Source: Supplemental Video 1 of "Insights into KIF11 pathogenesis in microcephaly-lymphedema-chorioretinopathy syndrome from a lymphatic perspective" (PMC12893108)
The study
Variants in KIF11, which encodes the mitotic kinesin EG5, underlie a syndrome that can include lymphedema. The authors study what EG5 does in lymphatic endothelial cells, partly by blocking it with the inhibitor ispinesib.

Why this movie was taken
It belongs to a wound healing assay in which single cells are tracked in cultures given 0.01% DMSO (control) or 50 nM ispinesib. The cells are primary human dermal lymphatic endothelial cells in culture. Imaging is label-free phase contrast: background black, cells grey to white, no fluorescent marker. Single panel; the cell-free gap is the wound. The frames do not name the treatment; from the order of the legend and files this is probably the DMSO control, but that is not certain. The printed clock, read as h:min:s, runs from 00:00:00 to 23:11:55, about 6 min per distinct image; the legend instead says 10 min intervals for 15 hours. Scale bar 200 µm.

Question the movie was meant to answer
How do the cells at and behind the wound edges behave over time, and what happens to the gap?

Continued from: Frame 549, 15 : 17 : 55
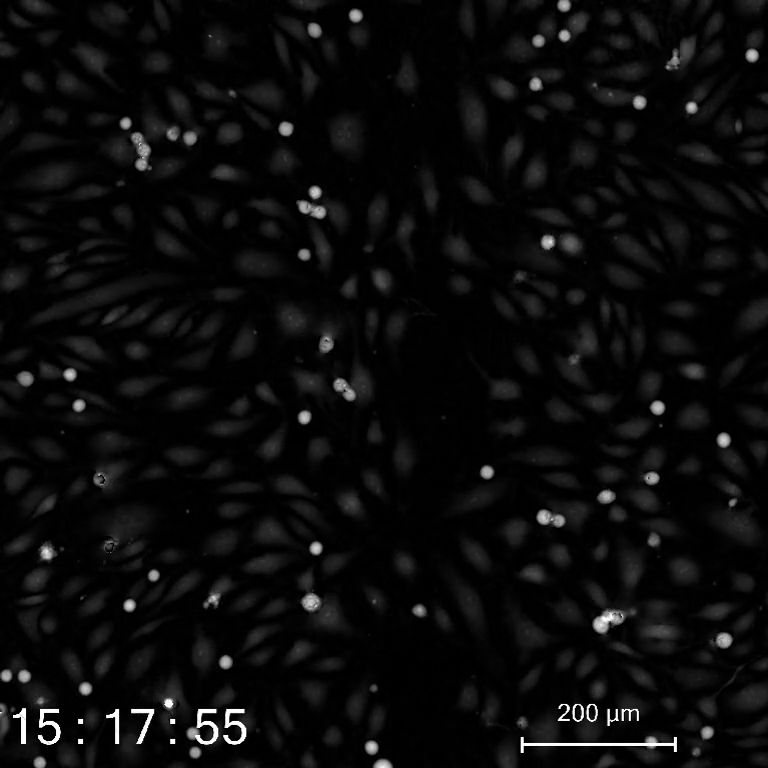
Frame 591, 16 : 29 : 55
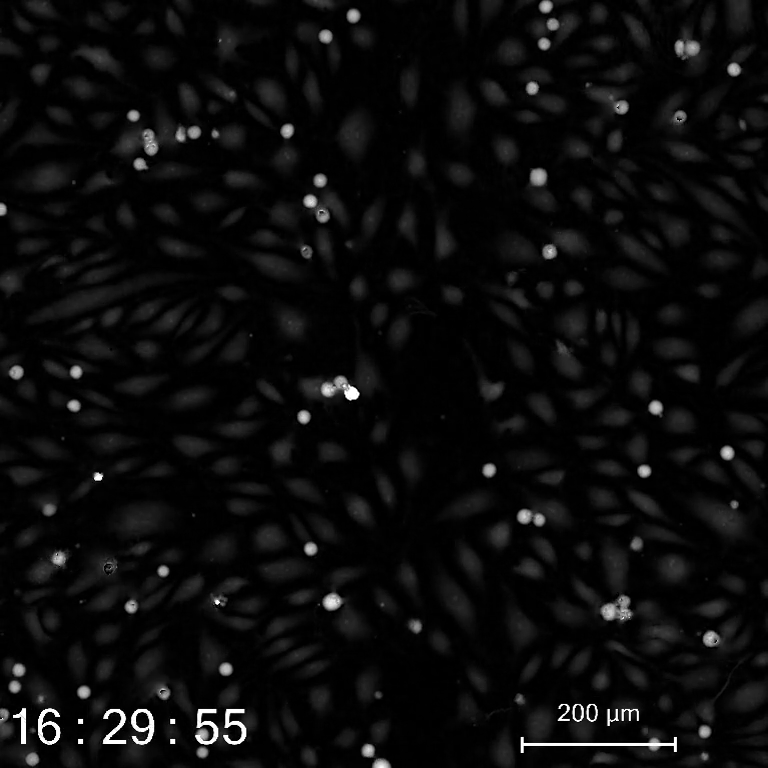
The lymphatic endothelial sheets keep closing the wound, but unevenly. Opposing cells interleave in the upper part, while about 100 µm stays open in the middle, where a right-edge cell advances about 15 µm behind its long process. Rounding cells and obstructive clusters may slow this stretch, though local differences in the original edge could do the same.

Some spread cells still round up, including a large one in the upper right sheet that becomes a bright sphere between about 15:41 and 16:05. Most older spheres remain uncleaved, favouring arrest under EG5 inhibition. The large right-sheet cell that began to re-spread at 14:36 finishes flattening here as a single cell, so slippage or recovery explains it better than division.

At the left front, a dark-rimmed cell shifts about 55 µm within 12 minutes and joins a pair, again implying loose attachment. One cluster member then turns intensely bright. The left-sheet cell that blebbed earlier flashes bright at 15:29 but is dark-rimmed again later, so brightness alone does not mark death.

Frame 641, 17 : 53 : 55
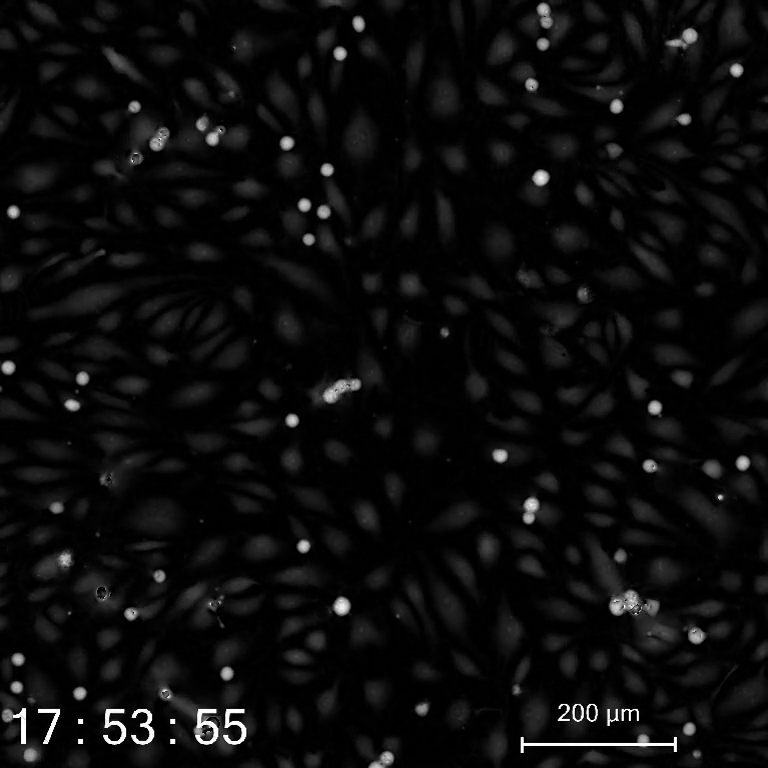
The lymphatic endothelial sheets keep filling the wound by crawling. The right-edge cell with the long process advances about 20 µm, and a spread cell moves roughly 25 to 30 µm obliquely into the central pocket, now about 80 to 90 µm wide. Elsewhere opposing cells increasingly interleave, but contact alone does not show new junctions.

Among the rounded cells, the large upper-right one remains a single sphere almost two hours after rounding, longer than mitosis usually lasts, still favouring arrest under EG5 inhibition. A touching pair near the right margin pivots without separating or cleaving, so the two probably adhere to each other more firmly than to the substrate. Another right-sheet sphere drifts about 70 µm, dims and turns ragged, perhaps blebbing toward death or failing to re-spread.

The intensely bright cell in the left-front cluster returns to ordinary brightness by 16:41, and one in the lower-right cluster turns from dark-rimmed to bright and back. Both appearances probably reflect thickness or focus, further weakening brightness as evidence of death.

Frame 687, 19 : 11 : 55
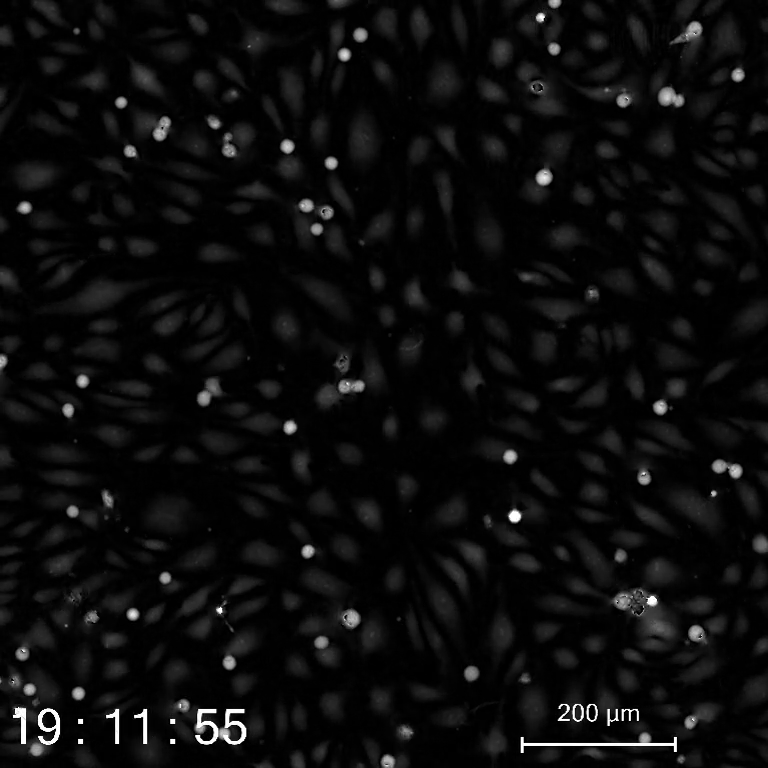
A left-sheet cell completes a division. It contracts from about 18:36, shows a faint band across its middle by 18:48, is a sphere at 19:00 and by 19:06 has split into two touching bodies, both already dimming by 19:11. Contraction to cleavage takes about half an hour, so some cells still build a working spindle. The large upper-right sphere from 16:05 remains single after three hours, so arrest under EG5 inhibition is still favoured for most.

Entry into the round state goes on: a large cell in the upper right sheet rounds by about 18:37 beside an already round neighbour, and two more round up below the wound's centre.

In the left sheet, the ragged, lobed body dims, moves about 50 µm and shows again as a lobed body by about 18:53 beside its dark-rimmed neighbour. It has not dispersed: the dimming reflects thickness or focus, while the lasting ragged outline still suggests a dying cell.

The adhering pair near the right margin slides together and appears as one body from about 18:36, so the two are probably stacked.

Closure is slow: a spread cell crawls about 25 µm into the central pocket, but the edge cell with the long process barely advances.

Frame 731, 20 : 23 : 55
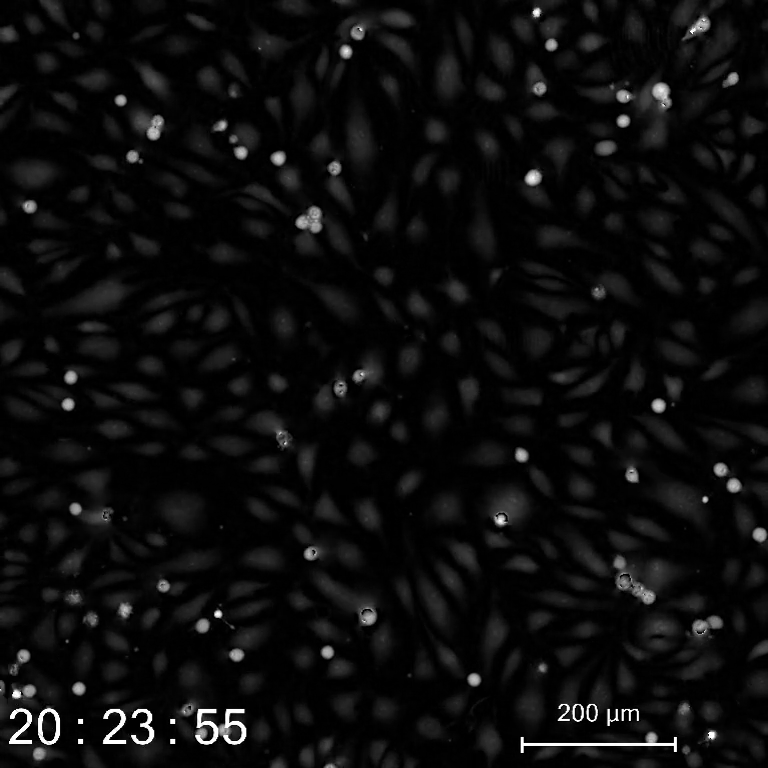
Round lymphatic endothelial cells now show opposing fates. In the left sheet, a smooth sphere near the wound turns ragged and lobed by about 19:59 without re-spreading, and another deeper in the sheet becomes granular, both probably blebbing toward death. Near the wound's centre, one body that separates from the rounded group by 19:35 dims and widens over the next 50 minutes, so some cells can still re-attach, perhaps after mitotic slippage.

The two daughters of the left-sheet cell that cleaved at 19:06 flatten and move apart by about 19:51. EG5 function is therefore not lost in every cell, although the upper-right sphere from 16:05 stays single beyond four hours and most others behave like it.

Entry continues: an upper-right oval cell contracts and brightens, and one left-sheet cell rounds up. Another sphere that turns up among the upper-right cells has not newly rounded: it rolls about 150 µm between 19:30 and 20:06, as a loosely attached cell would. Three left-sheet spheres gather into a tight cluster, probably through loose substrate grip and mutual adhesion.

Spread cells now occupy most of the central pocket, leaving scattered spaces rather than a continuous gap.

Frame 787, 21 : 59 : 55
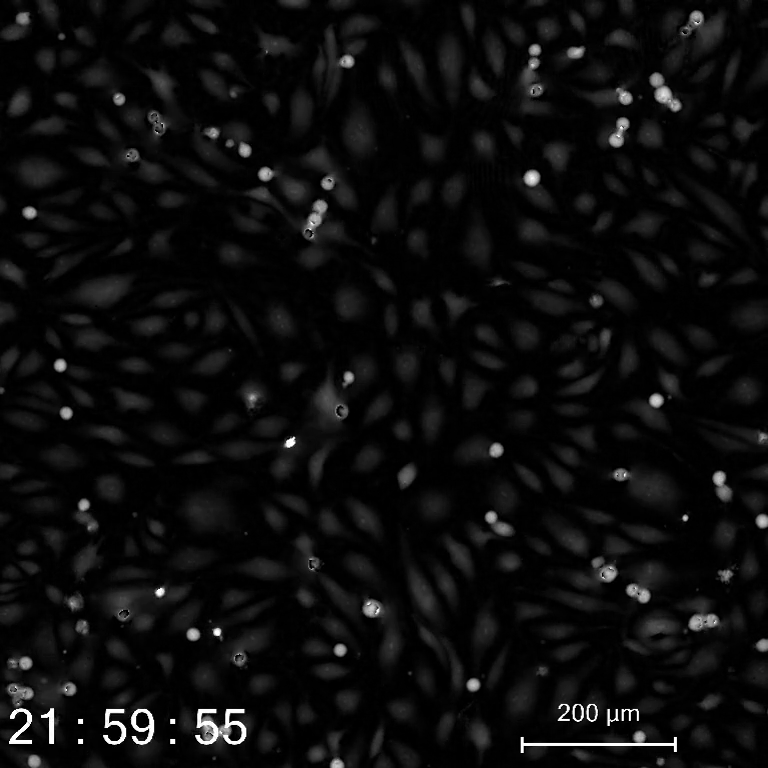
The lymphatic endothelial sheets have largely finished closing, so the main activity is now turnover of round cells. Spread cells occupy the former wound with only scattered spaces and little net advance, probably because contact on every side leaves few free edges to crawl into.

Cells still enter the round state: an upper-right oval cell becomes a sphere by 20:41, and a spindle in the wound's centre is contracted and brighter by 21:59. The large, bright upper-right sphere remains uncleaved, still favouring mitotic arrest under EG5 inhibition.

Death probably continues too. The ragged left-sheet cell near the wound ends as a small, compact body without re-spreading, and a granular body appears in the right sheet by about 21:36, where no sphere sat before, so it may be settled debris.

The single body near the right margin shows as two touching bodies again from about 21:03, so its cells were probably stacked. From about 21:50 one of the two dims and lengthens while the other stays round, so a long-rounded cell may be re-attaching; daughters of a division would be expected to spread together. The tight left-sheet cluster rearranges into a chain while its cells stay in contact, consistent with mutual adhesion and weak substrate grip.

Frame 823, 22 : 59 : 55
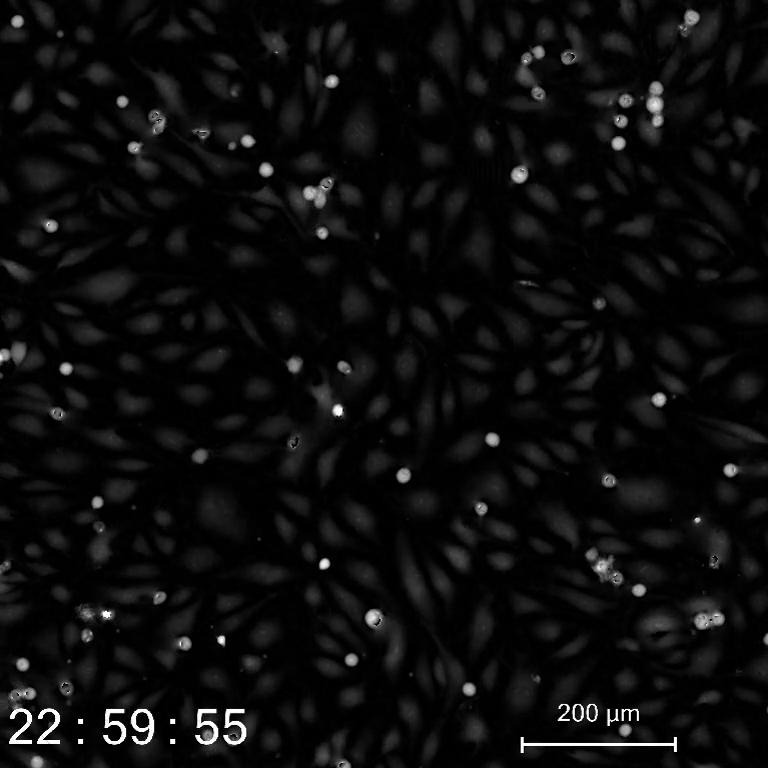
The closed lymphatic endothelial layer is now mostly exchanging cells between the flat and round states, with little net migration. The contracted spindle in the former wound completes rounding by about 22:35, and a left-sheet spindle draws in its ends from about 22:29 to become compact by 22:59. Neither has cleaved, so both could be entering mitosis, but they are too recent to call arrested. The large upper-right sphere is still single, continuing to favour EG5 inhibition.

Exit continues too. A round cell deep in the lower left sheet dims and widens between about 22:35 and 22:59 without visible cleavage, probably re-spreading after slippage or recovery. In the right sheet, a clustered round cell ends ragged and lobed, probably blebbing toward death, although debris could have joined it.

The left-sheet chain folds back into a clump while one cell sits apart, so these cells probably adhere weakly to both substrate and each other.

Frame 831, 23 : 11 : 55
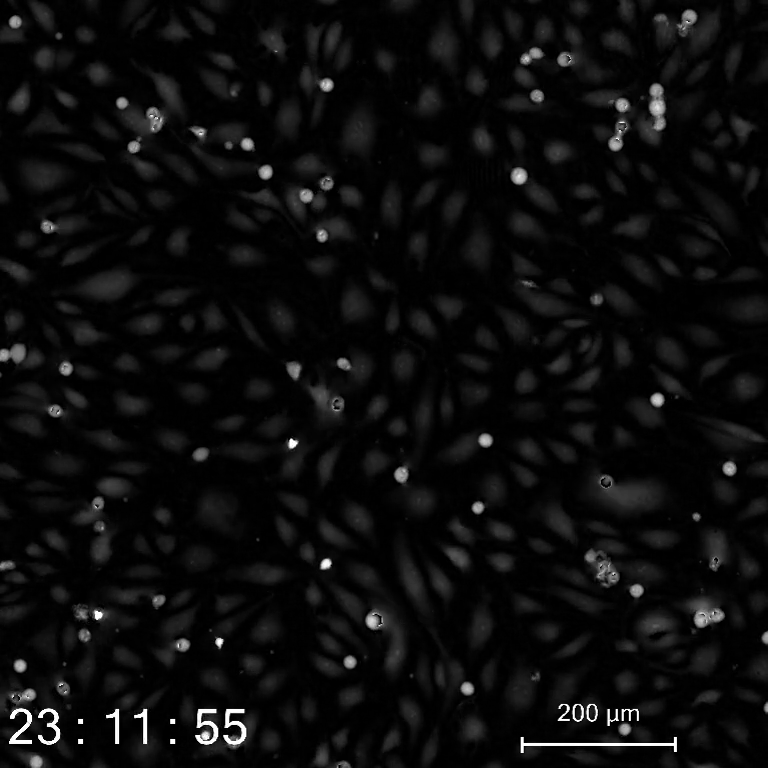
The closed lymphatic endothelial layer barely moves in these last 12 minutes, and flat cells still fill the former wound. One cell in a tight upper left-sheet clump loses most of its contrast, fading beside its round neighbour by 23:05 and further by 23:11. Its outline does not clearly widen, so it could be re-spreading or losing its contents as it dies. Several round cells switch between intensely bright and dark-rimmed with little displacement, again pointing to thickness or focus rather than a change of fate.

The recently contracted left-sheet spindle stays compact, and the large upper-right sphere is still single about seven hours after rounding. Over the whole movie, crawling by spread cells largely closed the gap while dozens of others rounded singly and mostly stayed uncleaved for hours; only two clear divisions stood out. In the study's other culture, by contrast, dividing cells contract, cleave and flatten within about an hour and few spheres persist. This culture is therefore very probably the ispinesib-treated one, with EG5-dependent mitosis mostly blocked and interphase crawling retained, although no spindle label confirms it.

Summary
Lymphatic endothelial cells close a wound by gripping the substrate, extending actin-driven fronts and, typically, passing pull to followers through junctions. Here contracted cells first re-spread (00:00 to about 02:06), then both margins crawled at roughly 15 to 20 µm/h. The gap narrowed from about 500 µm to 270 µm by 07:47 and 120 µm by 13:05; opposing cells interleaved unevenly from about 16:30, and only scattered spaces remained by 21:59.

Alongside migration, spread cells rounded up singly, mainly from about 04:42, reaching about forty by 11:54 and then plateauing. Round cells typically lasted about five hours or more, and one large sphere persisted from 16:05 to the end. Two cells did divide, each within about half an hour (cleaving by 09:12 and 19:06). Other round cells drifted, clustered, re-spread, or blebbed and shrank. The companion culture behaves like a control: cells contract, cleave and flatten within about an hour, and few spheres persist. So, despite the file order, this culture is very probably the ispinesib one, with mitosis mostly blocked and interphase crawling retained. Spindles, death markers and a printed treatment label are all missing.

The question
Partly answered. The gap's fate is clear: both sheets advance and largely fill it, as the frames at 00:00, 07:47, 13:05 and 19:11 show, with 23:11 showing the closed layer. Edge cells taper into the space and followers advance with them, while some cells at and behind both margins round up, stop crawling and are carried along or lose their grip. The companion closes sooner: its gap falls to about 130 µm by 07:48 and is essentially gone by 12 hours, near 23 µm/h per margin over the first eight hours against about 16 µm/h here. That agrees with slower wound coverage under ispinesib in HUVECs (PMC3926828), but one video per treatment, and a somewhat denser companion layer, cannot prove a drug effect on speed. Speeds also rely on the printed clock, which disagrees with the legend. Junctions, and thus the sealing of the layer, are not visible.

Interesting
Closure proceeds with very little division while dozens of cells stay round. Spread cells may cover the space by migrating and enlarging, so closure could mask a proliferation defect. I am confident about the persistent rounding, less so about cell enlargement. Segmenting cell areas with a nuclear label, alongside DMSO and mitomycin C controls, would test this and separate lost divisions from slower crawling.

Long-rounded cells move in jumps (about 85 µm within 12 minutes near 12:29) and form clusters that rearrange. They may lose substrate grip while keeping cell-cell adhesion, which could eventually deplete a vessel lining. Displacement is clear; the adhesion explanation is moderately likely. Imaging paxillin and VE-cadherin, with gentle flow, would test it.

Rounded cells diverge: one sphere, round since about 00:30, flattens without cleaving from 14:36, while another, round for about seven hours, erupts into blebs from 12:15 and sheds fragments. Arrest could end in slippage, producing tetraploid cells, or apoptosis; both fates are known for cells held by EG5 (KSP) inhibitors (PMC12832742). The divergence is fairly certain, its mechanism here speculative. Tracking H2B, cyclin B1 and a caspase reporter, then measuring ploidy, would distinguish them.

